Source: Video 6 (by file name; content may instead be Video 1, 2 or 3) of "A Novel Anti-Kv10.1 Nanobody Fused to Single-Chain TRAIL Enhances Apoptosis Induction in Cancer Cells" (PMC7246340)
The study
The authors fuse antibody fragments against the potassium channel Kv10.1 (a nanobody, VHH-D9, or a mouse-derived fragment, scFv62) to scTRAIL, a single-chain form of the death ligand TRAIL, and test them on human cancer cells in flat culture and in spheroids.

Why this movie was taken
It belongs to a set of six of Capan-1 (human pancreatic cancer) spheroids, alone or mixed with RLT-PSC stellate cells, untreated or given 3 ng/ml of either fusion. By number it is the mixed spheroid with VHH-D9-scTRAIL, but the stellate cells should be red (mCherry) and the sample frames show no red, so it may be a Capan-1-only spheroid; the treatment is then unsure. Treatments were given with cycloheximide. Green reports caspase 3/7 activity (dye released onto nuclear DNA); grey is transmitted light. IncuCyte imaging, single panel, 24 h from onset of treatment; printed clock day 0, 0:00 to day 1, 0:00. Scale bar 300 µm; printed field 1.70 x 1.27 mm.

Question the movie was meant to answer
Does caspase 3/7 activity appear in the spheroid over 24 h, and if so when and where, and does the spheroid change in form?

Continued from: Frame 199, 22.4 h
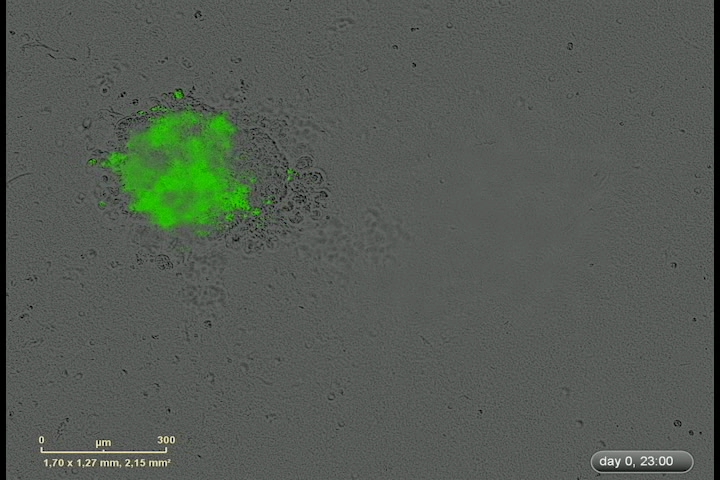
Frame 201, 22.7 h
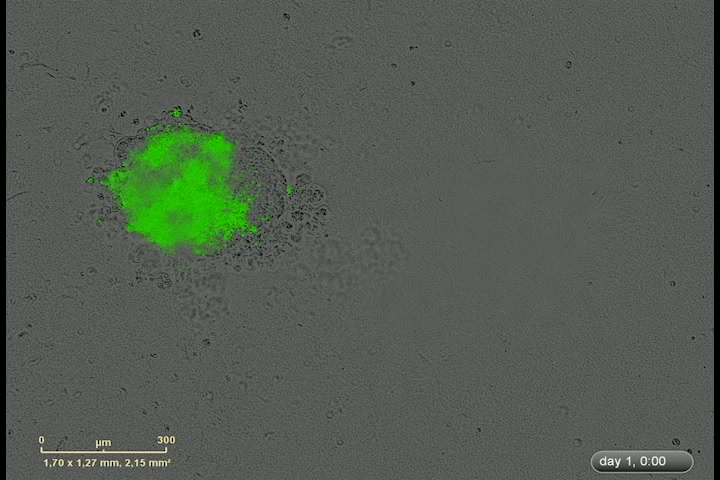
The spheroid ends the 24 h with caspase 3/7 activation still building, mainly in its lower half. Between 23:00 and 24:00 the lower field becomes brighter and more uniform, and separate foci along its edge toward the granular flank merge with it. Cells there have probably kept crossing the threshold, although more dye binding to DNA in cells already dying would look similar. Dim patches persist in the enclosed area, beneath the upper rim and on the flank away from the loose-cell sheet, so closure is incomplete.

The granular flank gains more faint specks inside its curved border, but remains mostly negative. The fragmented cluster at that border now looks like one compact spot, possibly through refocusing.

The spheroid therefore goes from no detectable signal to widespread, lopsided activation over about two thirds of its outline, with a ragged fringe but a core of unchanged size. Executioner activity and structural collapse are separable here, probably because dying cells stay trapped among neighbours. The control spheroid stays near 20%, so this late rise is probably due to scFv62-scTRAIL, alone or with cycloheximide; one spheroid per condition cannot settle it.

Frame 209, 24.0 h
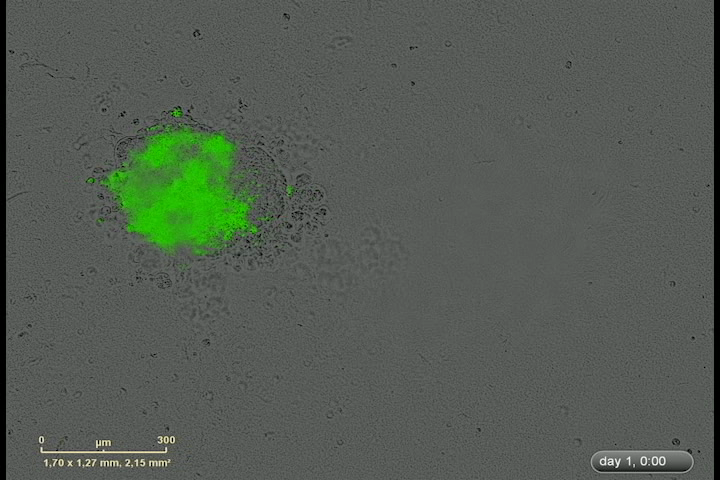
The spheroid shows no further activity: the printed clock still reads day 1, 0:00, and every caspase 3/7-positive area, rim cell and background speck is unchanged, so the last acquisition is simply being held. The steady signal is not a plateau, because caspase activation was still building in the final hour that was actually recorded.

The spheroid's core stays cohesive and similar in size, but its smooth border had already given way to a loose fringe in the first hours, before most of the caspase signal appeared. That loosening therefore cannot simply be a consequence of the later widespread activation. It could reflect weakened adhesion, cells loosely attached from the start, or deaths that left no lasting signal, and shifting focus exaggerates it. Whether the mostly negative cells of the granular flank survive, and whether the core would later disintegrate, lies beyond this recording.

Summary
Capan-1 cells hold together by adhesion as a spheroid about 0.4 mm across. The opening title names the treatment as scFv62-scTRAIL, 3 ng/ml, and no mCherry is visible, so this is a Capan-1-only spheroid. From other work, TRAIL clusters death receptors and drives caspase-8 to activate caspases 3/7, cycloheximide removes short-lived inhibitors, and each cell dies when its own initiator caspase activity rises fast enough (PMC4461398).

No caspase 3/7 signal is detectable at 0:00. By 1:00 the field of view, with spheroid and neighbouring cells together, has shifted about 0.6 mm; other spheroids of the set make similar jumps, so the plate was probably reseated. Isolated positive spots then lie mostly outside the spheroid. Faint foci appear within its outline at 2:00, and a rim patch brightens from 5:00 to 7:00, while the border becomes a ragged fringe. From about 8:00 signal is denser over the middle than at the rim. Coverage of the outline reaches about 8% at 14:00, 26% at 19:00, 50% at 21:00 and 67% at 24:00, still rising. One granular flank stays mostly negative. The core remains cohesive and similar in size.

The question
Caspase 3/7 activity does appear: faintly within the outline from 2:00, clearly at the rim by 7:00, mostly over the centre from about 8:00 to 10:00, and widely from 19:00 to 24:00. Form changes modestly: the edge loosens early, while the core does not collapse.

The control Capan-1 spheroid also activates caspases, sooner: it covers about 6% of its outline at 4:00 and levels off near 17-20% from 13:00. This spheroid passes it only at 18:00 to 19:00. The early foci are therefore not evidence of drug action, and the late rise probably is. A VHH-D9-scTRAIL spheroid rises similarly late and at least as far. With one spheroid each, and no view of whether the control had cycloheximide, the split between fusion and cycloheximide stays open. Projection and blur hide depth, so death in the true core is unproven and signal area is not the fraction of dying cells.

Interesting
1. The granular flank stays mostly negative. The VHH-D9 spheroid leaves a flank on the same side of the view uncovered until late, so shared geometry, such as a thinner layer or tilt, may matter as well as exposure, sensitivity or earlier death. The asymmetry is clear, its cause unknown. Three-dimensional imaging with a viability dye, then staining for cleaved caspase-3, DR4/DR5 and Kv10.1, would separate these.

2. The early rim patch stops growing, while central signal multiplies and rises sharply after 17:00. In other cancer spheroids, stressed inner cells carry more TRAILR2 and are the most TRAIL-sensitive, shielded by resistant layers (PMC7560834). That or delayed penetration could apply here; I am fairly sure of the projected pattern, unsure of the mechanism. Labelled fusion and light-sheet imaging in replicate spheroids could test it.

3. The fringe loosens before most caspase signal appears, yet the core keeps its size. Adhesion loss or outward spreading may be partly caspase-independent, with dying cells trapped by neighbours, though focus changes exaggerate the loosening. Cycloheximide-only controls, a caspase inhibitor, E-cadherin imaging and longer recording would help.

